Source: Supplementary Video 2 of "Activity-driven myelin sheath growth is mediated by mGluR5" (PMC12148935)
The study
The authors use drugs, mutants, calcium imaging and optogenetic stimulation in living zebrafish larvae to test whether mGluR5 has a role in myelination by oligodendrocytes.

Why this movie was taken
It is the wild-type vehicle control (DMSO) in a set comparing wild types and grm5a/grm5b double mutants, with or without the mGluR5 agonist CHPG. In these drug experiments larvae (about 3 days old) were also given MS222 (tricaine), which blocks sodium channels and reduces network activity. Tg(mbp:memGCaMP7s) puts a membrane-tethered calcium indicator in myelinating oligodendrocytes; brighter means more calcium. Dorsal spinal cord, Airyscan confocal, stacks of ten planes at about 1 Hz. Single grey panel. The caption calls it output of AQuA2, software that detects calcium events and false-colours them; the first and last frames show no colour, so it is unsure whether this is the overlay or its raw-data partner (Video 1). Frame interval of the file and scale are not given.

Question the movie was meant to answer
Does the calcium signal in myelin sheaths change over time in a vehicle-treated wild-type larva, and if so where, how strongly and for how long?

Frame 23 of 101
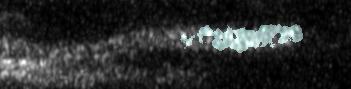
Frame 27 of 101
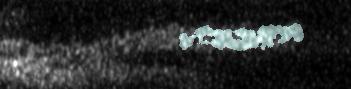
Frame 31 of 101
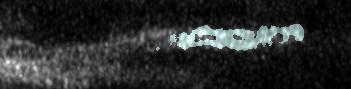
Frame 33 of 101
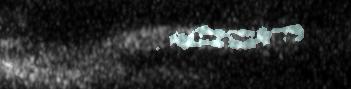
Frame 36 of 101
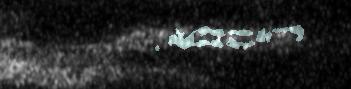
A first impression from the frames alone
Calcium-dependent brightening peaks later and later along one sheath, like a very slow wave. Seen, using the paired raw recording as measured in the notes: the far stretch peaks near frame 22, the back edge near 34, just behind it near 40, the mid-sheath near 46, and the stretch nearer the opposite end at about 55 to 60. The peaks are modest (about a quarter to 40%), and the far stretch has largely fallen before the mid-sheath peaks. Inference: simple spreading of one pulse should weaken with distance, but the last stretch gains about as much as the first, so release may be renewed along the way, or neighbouring release sites may fire in turn. A wave at about one sheath-width per four to five frames would be slow, if frames are about 1 s apart. A slow roll or tilt of the sheath through the ten planes could imitate the order.

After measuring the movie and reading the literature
Weak brightening peaks later along one myelin sheath
In one untreated zebrafish myelin sheath, a weak brightening appears together over the outer part and then peaks later and more faintly towards the middle over about half a minute, but this happened once and nothing in the recording rules out the sheath tilting.

The test that would settle this finding cannot be run: there is no calcium-insensitive marker, the ten planes are collapsed, and there is only one vehicle-treated wild-type sheath. What follows is one event in one sheath, and the slow delay is absent from the other three recordings I measured.

Video 1 is the same recording without the overlay, so I measured raw pixels after undoing its colour table. The sheath brightens modestly. Its outer part (x 215-302) peaks together near frame 22; towards the middle the peak comes near frames 33, 37, 41 and 47. The order appears in both halves of the sheath width and in alternate frames, and half-rise times shift too. Surrogates with the same autocorrelation match the order in 0.2-0.4% of draws; slope alone is borderline, and these tests were chosen after seeing the data.

Three parts of the first reading fail. The outer part has zero lag. The claimed last peak at frames 55-60 is only 7%, 1.6 noise units. Amplitude falls from about 34% to 7%, so renewed release is not needed. A fading spread, or two or three sites firing in turn, would do; one intermediate position peaks at 22 or 32 depending on binning, which fits separate sites.

Motion in depth remains the main threat. The centre moves under a pixel, but apparent width rises with brightness in all five segments where the delay lies (r=0.26-0.67), neighbouring structures drift by as much as the event, and one process beside the delayed stretch dims as the sheath brightens (r=-0.56). I put a calcium origin for the delay at about 55%. Mechanism is untested.

With 1.22 s per frame from Fig. 4b and an inferred scale, the delay corresponds to about 0.2 um/s over 6 um. In the one CHPG-treated sheath, a large event sweeps about twenty times faster. The mutant DMSO peak drifts but its onset does not; mutant CHPG shows no order, though sheaths overlap there. One sheath per condition supports no comparison of treatments or genotypes.

The paper boxes this sheath in Fig. 4b and averages it in Fig. 4f; what I read measures amplitude, frequency and duration. Calcium waves in internodes are already a published title, Battefeld 2019, seen only as a citation in PMC10767123 and not opened. I rate this a weak possible case of a known kind.

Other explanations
1) Two or three separate local transients (far about frame 22, middle about 33-41), a form of the calcium reading: for, zero lag then a step to 11 frames, and bimodal peaks at x~217; against, the diagonal ridge. About 27%. Continuous decrementing spread: about 25%.
2) Slow roll, tilt or focus change through ten planes, or registration residue: for, width-brightness correlation in the crawling segments, neighbour drift and anticorrelation, small amplitude; against, centre moves <1 px and both halves of the width show the same order, which does not exclude tilt along the sheath. About 32%.
3) Chance ordering of slow fluctuations: surrogates 0.2-0.4%, but post hoc and slope alone 4.5-5.7%. About 13%.
4) Regenerative wave with renewed release along the whole sheath (first reader): amplitude falls and the last stretch is not significant. About 3%.
5) AQuA2 mask artefact: not the cause, since the order is in raw pixels.

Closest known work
Nearest opened: PMC12148935 (source): displays this same event; delay and speed not measured in what I read. PMC10767123 (opened at search words): mouse oligodendrocyte calcium and sheath extension; its reference list cites Battefeld et al. 2019, 'High-frequency microdomain Ca2+ transients and waves during early myelin internode remodeling', Baraban 2018 and Krasnow 2018. I could not open those three (searches 30, 31, 35, 37 did not return them; a guessed id failed), so their wave speeds are not compared and novelty is not established. PMC8445327 and PMC6771819 were seen only as abstract openings. What is left as possibly new: the slow, fading, part-sheath delay in one vehicle-treated zebrafish sheath.

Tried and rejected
Lateral drift and duplicate frames rejected as causes. Mean RGB of the raw movie misled because Fire is not monotonic; colours were inverted. The other three recordings were inverted with the same table but not calibrated on their overlays. Whole-sheath smooth wave rejected (zero lag for x>=215). Peak at 55-60 near the opposite end not significant (z=1.6). Second rise at 77-89 not a convincing second wave. Mutant CHPG: the band mixes overlapping sheaths, so its lack of order is weak evidence. Positive control: in WT CHPG half-rise steps monotonically 15 to 19, matching the stills, although its peak frames are not monotonic (19-25). My first draft called the width check inconsistent in sign; in the delayed segments it is positive throughout, and I lowered the probability. Neighbour drift could be their own calcium; not separable.

